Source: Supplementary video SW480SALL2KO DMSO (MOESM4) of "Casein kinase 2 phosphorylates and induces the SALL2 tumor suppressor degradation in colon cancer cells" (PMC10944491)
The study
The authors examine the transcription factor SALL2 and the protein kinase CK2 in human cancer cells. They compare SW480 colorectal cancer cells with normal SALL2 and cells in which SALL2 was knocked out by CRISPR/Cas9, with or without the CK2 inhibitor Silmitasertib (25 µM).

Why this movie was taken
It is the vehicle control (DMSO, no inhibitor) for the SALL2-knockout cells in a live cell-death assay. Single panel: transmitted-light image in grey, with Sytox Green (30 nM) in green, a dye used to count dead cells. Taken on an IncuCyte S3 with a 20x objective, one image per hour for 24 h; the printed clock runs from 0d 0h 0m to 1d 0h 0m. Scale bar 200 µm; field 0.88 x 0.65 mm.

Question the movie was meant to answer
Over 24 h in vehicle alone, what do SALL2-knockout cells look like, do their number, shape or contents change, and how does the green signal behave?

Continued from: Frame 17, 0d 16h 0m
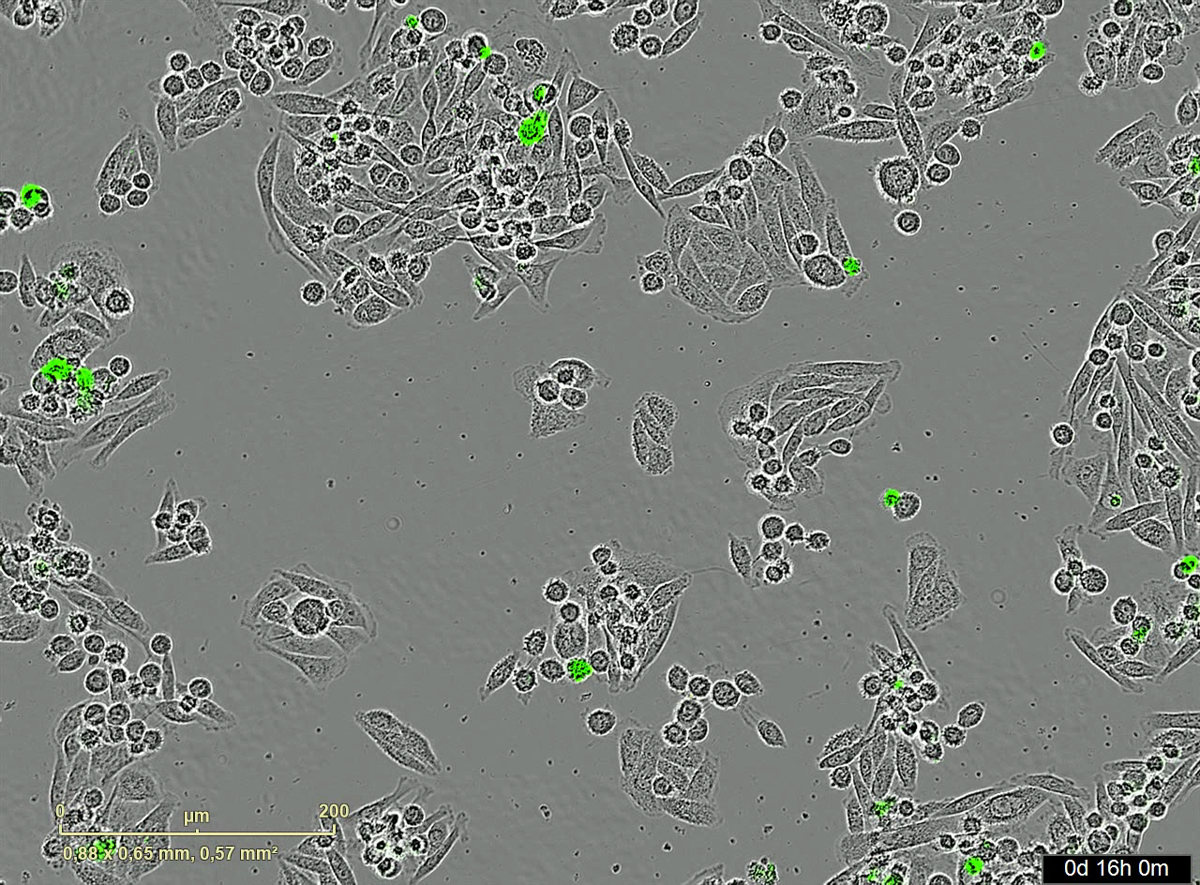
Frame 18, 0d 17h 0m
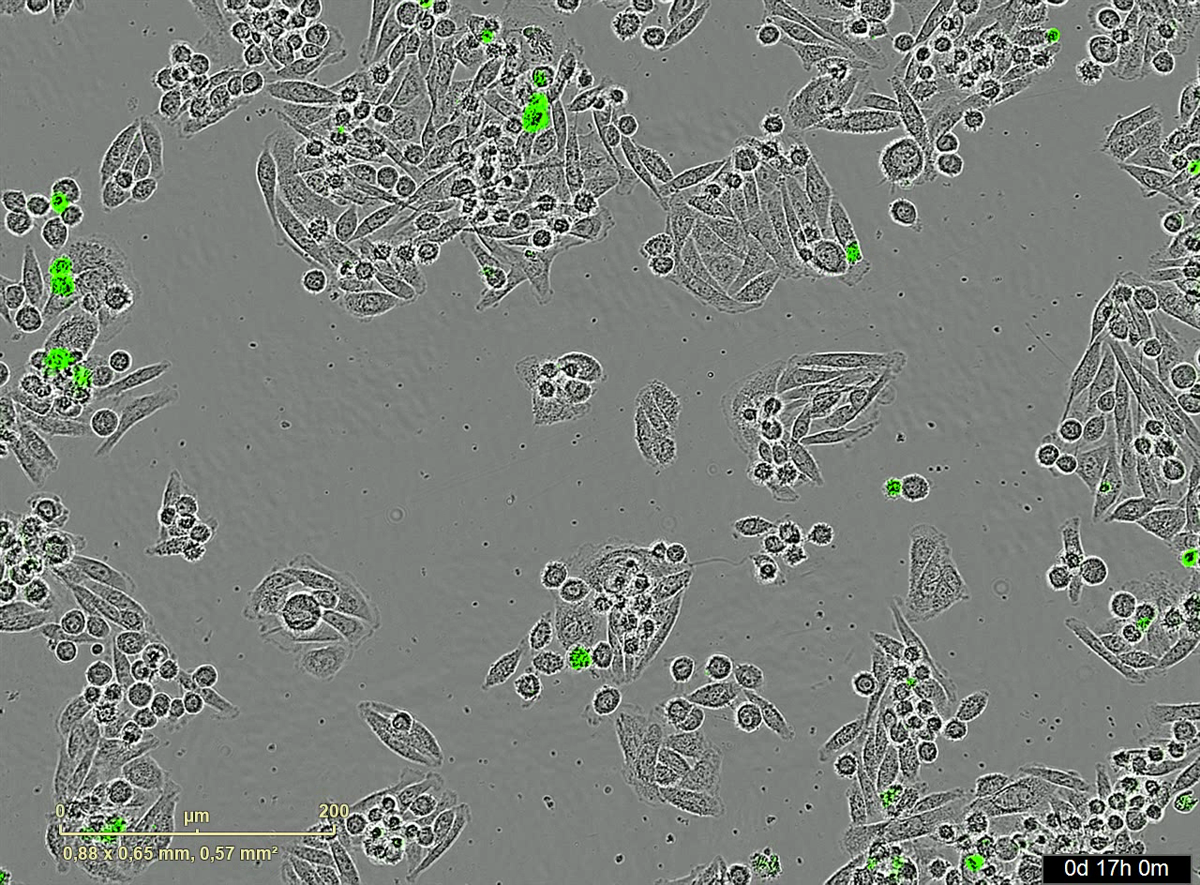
In the left island, two adjoining knockout cells lose their membrane barrier within the hour. Rough-surfaced bodies that held only weak, speckled Sytox at 16 h are strongly labelled by 17 h, beside the large spread cell. This repeats the earlier faint-then-bright sequence, probably as small leaks become full rupture and expose DNA. They could be sisters dying in step, but their origin is unknown. Most neighbours, including the isolated corpse's partner, still exclude dye, so death stays local.

Division continues nearby. Just below that island, one of two parallel elongated cells is replaced by a smooth sphere while the other stays spread, most simply mitotic entry with loss of adhesions. In the small flat island left of the largest one, the four round cells look less spherical, so probable daughters are starting to re-spread.

The left-edge corpse moves inward with its round neighbours, showing weak anchorage. Widespread vacuolation remains absent.

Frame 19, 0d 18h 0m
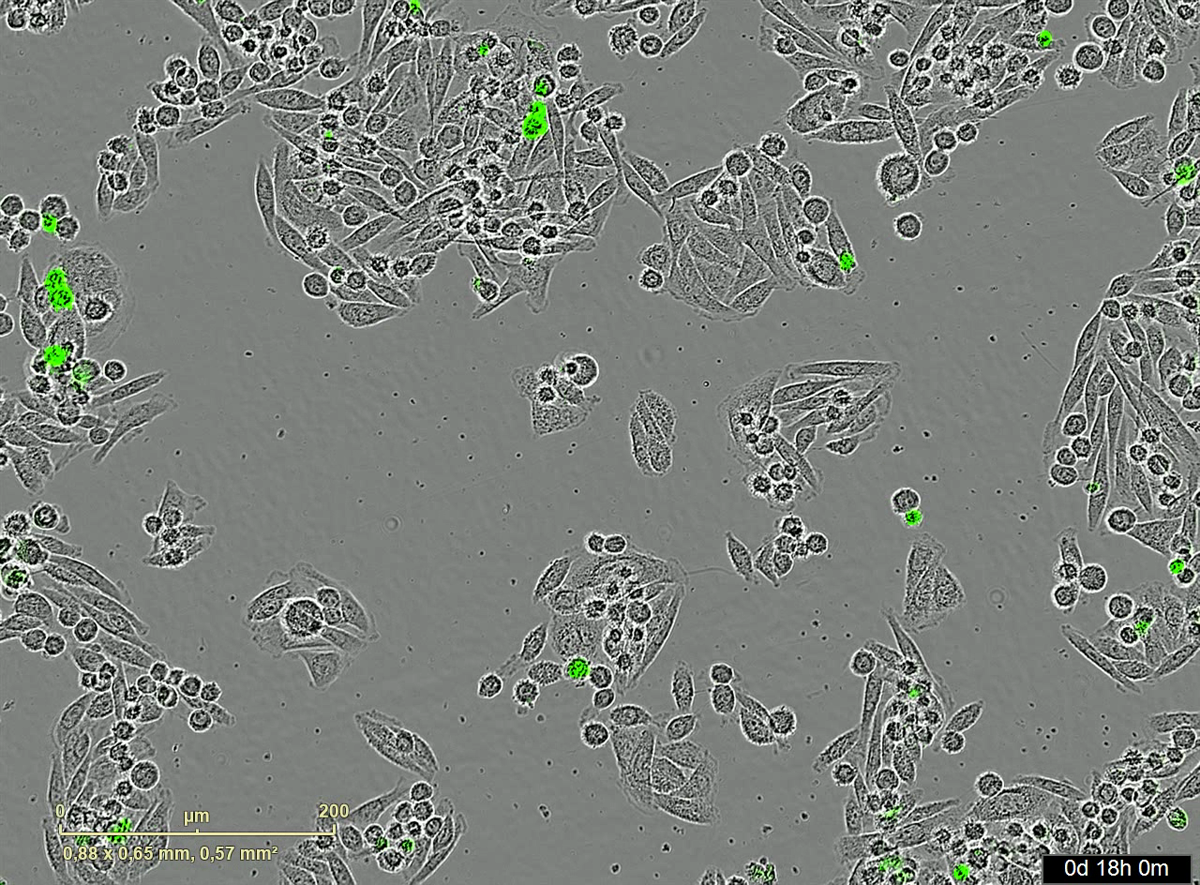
The knockout cells are mostly re-spreading this hour, so the cell cycle still runs to re-attachment at 18 h. In the small lower-left cluster, cells that were largely round extend broad, pointed margins. Beside the lower central island, one cell of the loose group to its right becomes a spindle, as does a round cell below. Actin-driven protrusion and new adhesions are the likely mechanism.

The smooth sphere beneath the left island, first seen at 17 h, is gone, with a smaller round cell and slender cells in its place. This fits a division completed within about an hour, though neighbours obscure the count. In the small group between the largest and lower central islands, an oval cell rounds into a sphere, which could be mitotic entry or rounding for another reason.

Two adjacent bodies at the left edge, level with that lower-left cluster, gain weak, speckled Sytox, suggesting early leakage. One labelled patch in the left island fades, perhaps as DNA degrades or disperses. The isolated corpse swings around its dye-excluding partner. Widespread vacuolation remains absent.

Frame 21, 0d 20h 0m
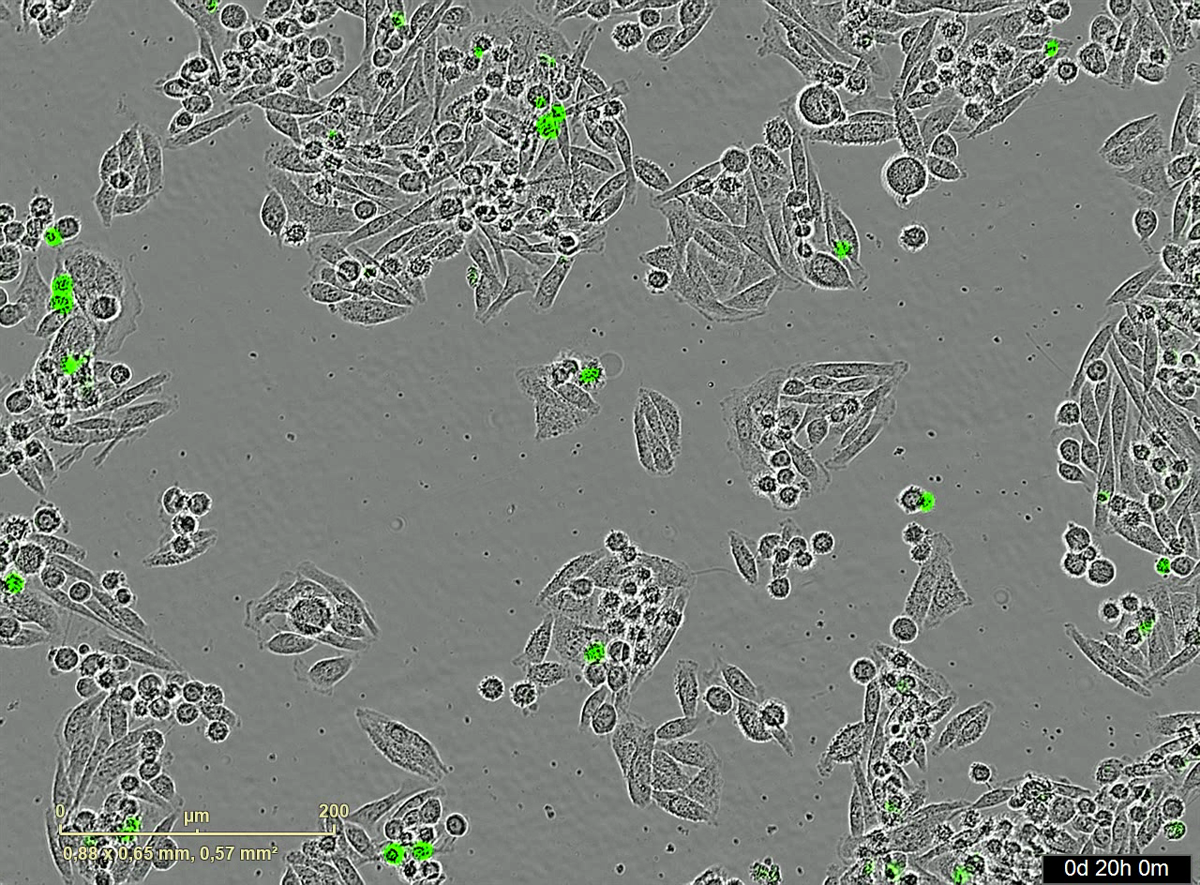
Two outcomes of rounding now sit side by side in the knockout culture. In the small group between the largest and lower central islands, the cell that became a sphere at 18 h turns rough and weakly Sytox-labelled by 19 h, then bright with a pale balloon beside it by 20 h. It died without dividing, either from mitosis or after rounding for another reason.

Two neighbours in the cluster at the lower edge also pass from weak to strong labelling by 19 h. Of the two leaky bodies at the left edge, one is clearly bright by 20 h. These support gradual leakiness ending in rupture, but most cells still exclude dye.

Division continues: above the isolated triangular cells, a sphere at 19 h gives two small bodies by 20 h. At upper right, two giant cells, each about 28 µm across, are now smooth spheres. The lower one, already retracted, loses its rough edge by 19 h; the upper one, beside the right-central island, is flat at 18 h, half drawn in at 19 h and round at 20 h. Both could be polyploid cells entering mitosis. The lower-left cluster loses its newly spread upper margin, so attachment is reversible. Widespread vacuolation remains absent.

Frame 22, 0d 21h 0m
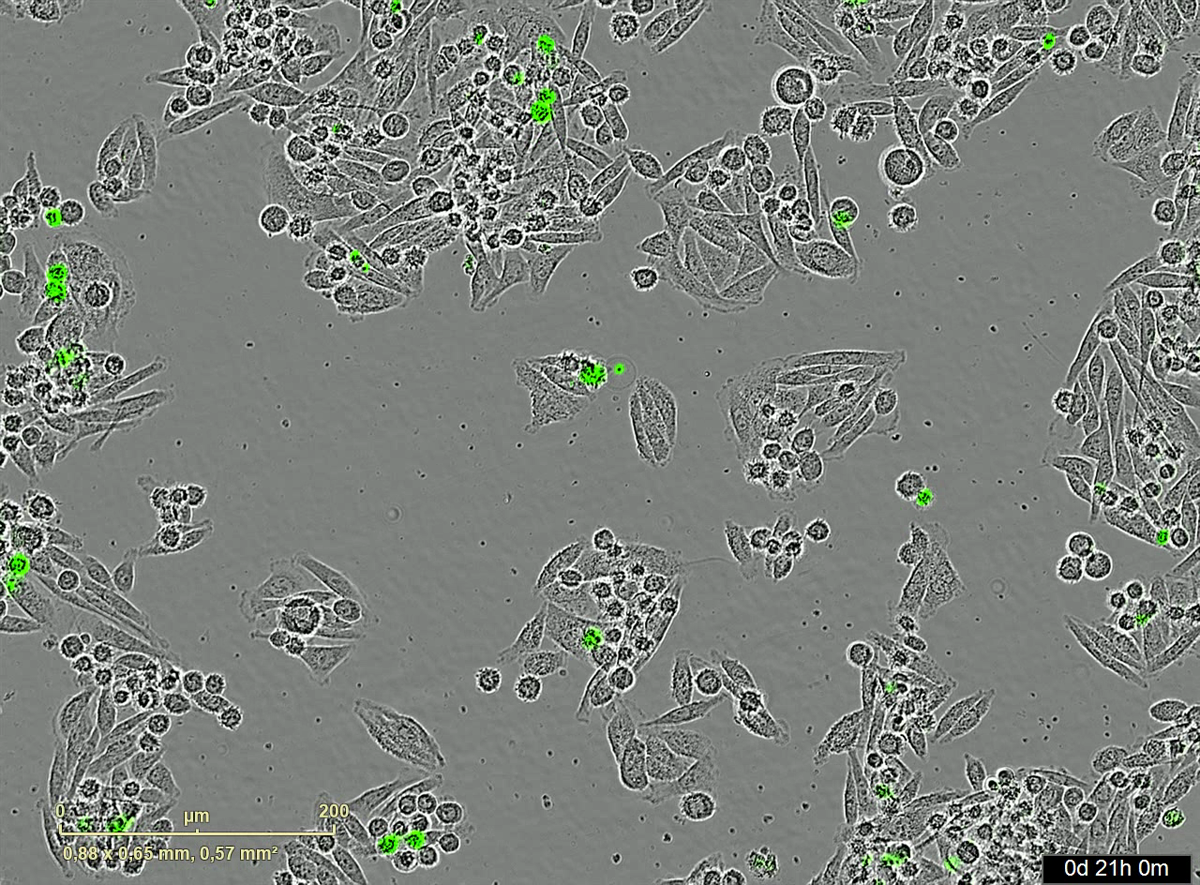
The death in the small group between the largest and lower central islands now shows what lies behind the ballooning. The body that lost its membrane barrier at 20 h is more extensively Sytox-labelled, and a separate bright spot sits inside its pale balloon, which was empty an hour ago. DNA or a nuclear fragment has therefore probably entered the blister, which fits a nucleus breaking up during apoptosis before secondary rupture, although debris behind the balloon could look the same.

Near the top of the largest island, a weakly labelled patch becomes strong. It lies where a cell contracted and blebbed at 15–16 h, so these are probably its remains, with full membrane failure about five hours after fragmentation. At the left edge, a second patch appears beside the bright body, on the side away from the other leaky cell, which stays weak.

Survivors keep cycling: the oval cell on the left margin of the largest island becomes a smooth sphere, and a spread cell at the base of the lower central sheet rounds, both probably entering mitosis. Between the two giant spheres at upper right, a spindle gives two rough bodies within the hour, while both giants stay undivided. The isolated corpse's partner still excludes dye. Widespread vacuolation remains absent.

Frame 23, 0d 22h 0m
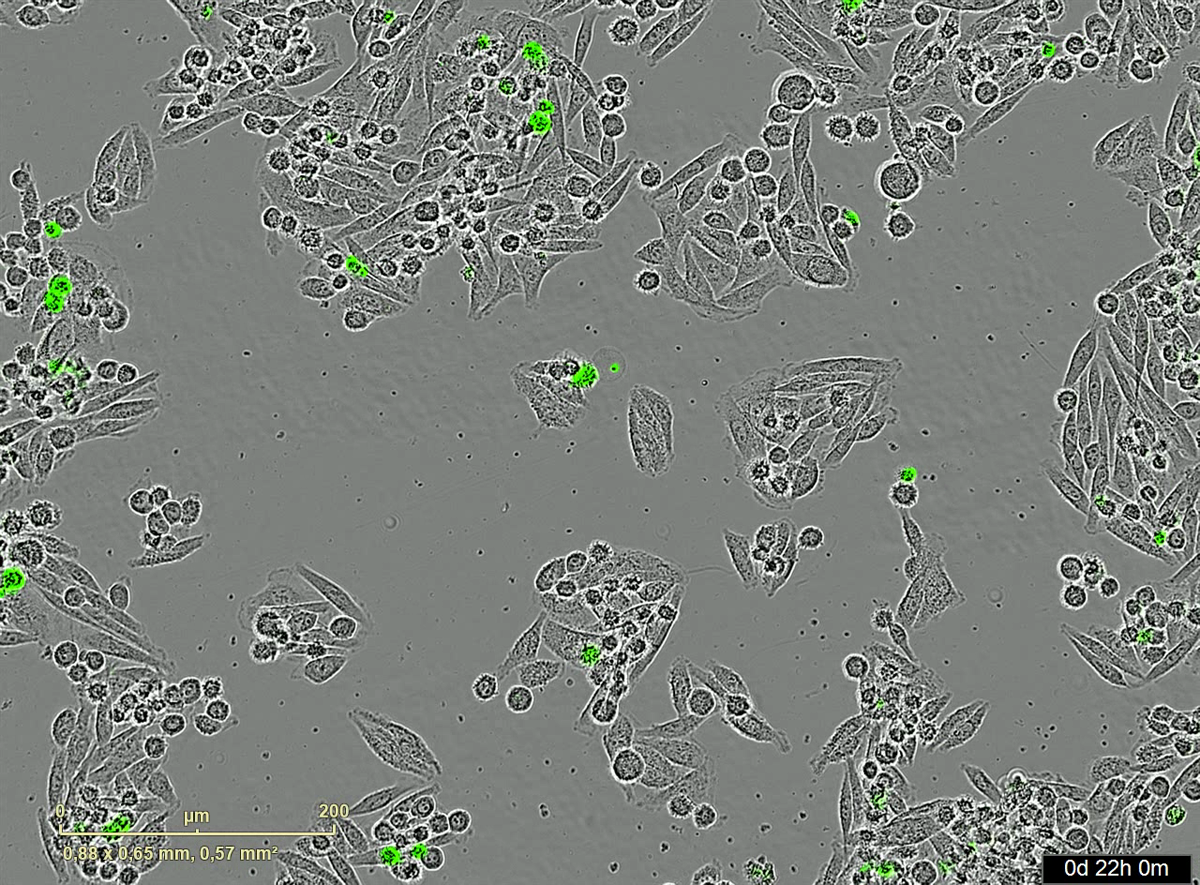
The knockout cells complete the mitoses that began an hour earlier. On the left margin of the largest island, the smooth sphere is replaced by two smaller round cells, and the sphere at the base of the lower central sheet also gives two, confirming that both had rounded to divide. In that same sheet, a flat neighbour now becomes a sphere, probably the next to enter mitosis. The loose trio near the right-hand island becomes at least four cells, most simply through another division. Both giant spheres at upper right stay undivided, the lower one for at least three hours; since each was a spread cell before it rounded, a slow or arrested mitosis is more likely than a failure ever to spread.

Death remains local. At the lower left of the largest island, two small Sytox spots become a larger, intense patch, probably as another membrane fails fully. The ballooned corpse keeps its labelled spot inside the blister, which favours trapped DNA over passing debris. The isolated corpse swings around its dye-excluding partner. Widespread vacuolation remains absent.

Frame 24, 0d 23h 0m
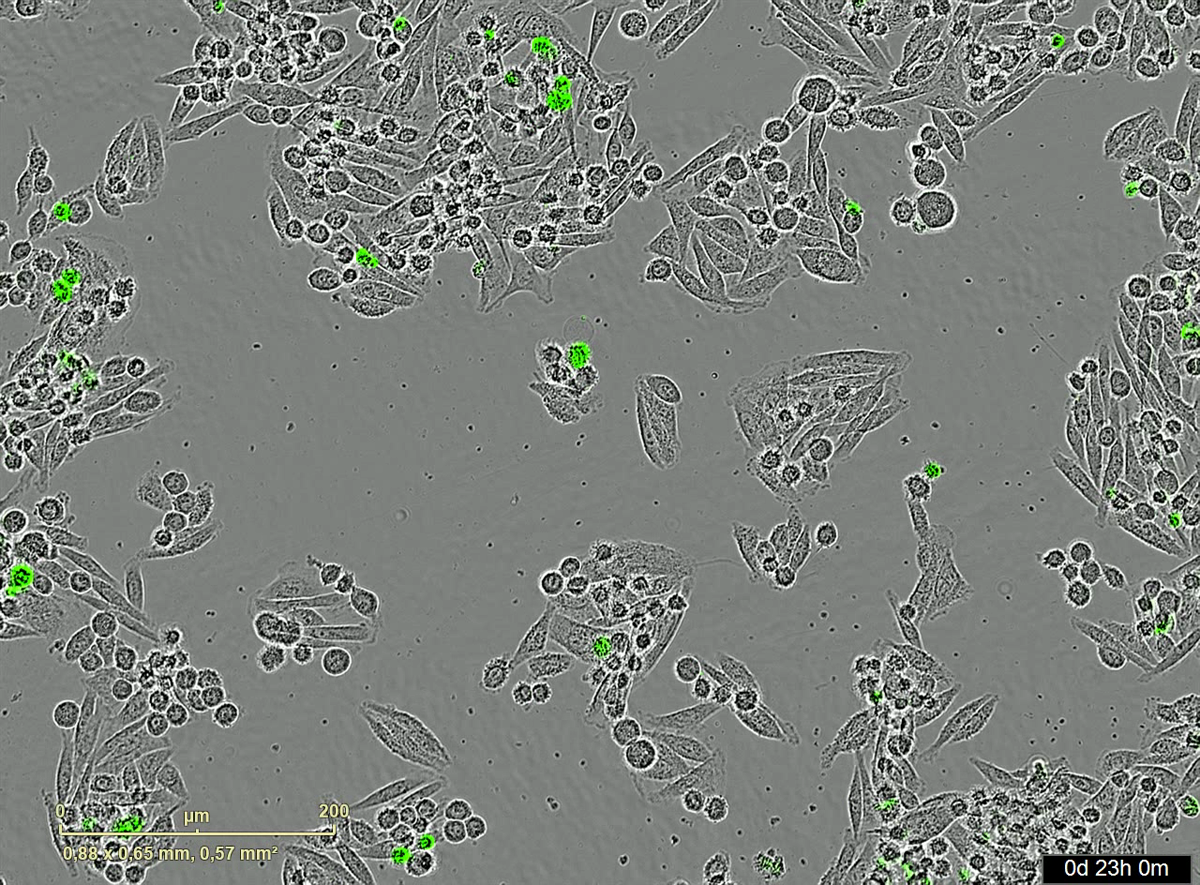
The knockout cells are still dividing at 23 h. Left of the lower central sheet, one isolated sphere is replaced by two touching, smaller cells. In the sheet itself, the sphere formed at 22 h stays undivided while a neighbour just above rounds, so mitosis, if that is the cause, runs out of step even between adjacent cells. In the small island further left, a spread lower cell also becomes a sphere. At upper right, the lower giant now touches a medium-sized sphere, but it is still about 27 µm across and has lost no size, so the newcomer is probably a neighbour that rounded rather than half of an unequal division. The upper giant also stays whole.

Beside the ballooned corpse, flat cells retract into rough, round bodies that exclude Sytox. They may be losing adhesion, but death cannot be inferred yet. The balloon swings around the corpse and its labelled spot shrinks to a faint point at the rim, probably as trapped DNA escapes or degrades.

New Sytox spots appear in two groups near the right edge, so death remains scattered. Widespread vacuolation remains absent.

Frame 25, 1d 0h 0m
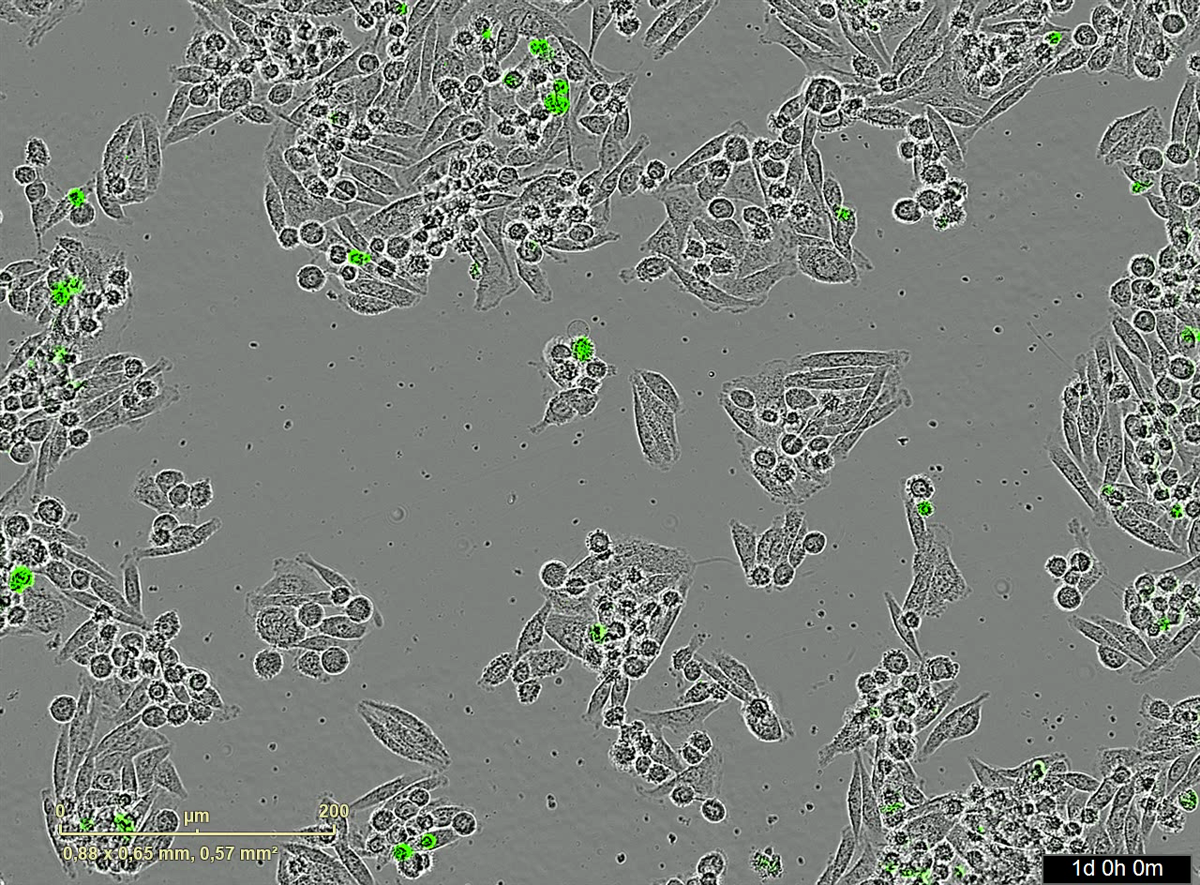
The two giant spheres at upper right now part ways. The lower one is replaced within the hour by several smaller, rough-surfaced bodies, after at least four hours as a smooth sphere. This fits a delayed division, probably of a polyploid cell and possibly multipolar, and weakens the idea of permanent arrest. Fragmentation remains possible, but the weak Sytox spot beside the cluster was already there at 23 h and most of the new bodies exclude dye. The upper giant, beside the right-central island, is still one sphere, but clefts now divide its interior into lobes; this could be several furrows closing at once, or internal vacuoles or overlapping cells.

At the base of the lower central sheet, the sphere formed at 22 h and its rounded neighbour give way to a cluster of smaller cells, supporting mitosis in both. In the loose group near the right edge, a cell spreads a broad margin as it re-attaches.

Beside the ballooned corpse, the retracted cells still exclude Sytox and one extends a pointed margin, so their rounding has not led to death so far. The balloon shrinks, and the isolated corpse swings back against its intact partner.

After 24 h in vehicle, knockout cells still divide and re-spread; death remains scattered, without widespread vacuolation.

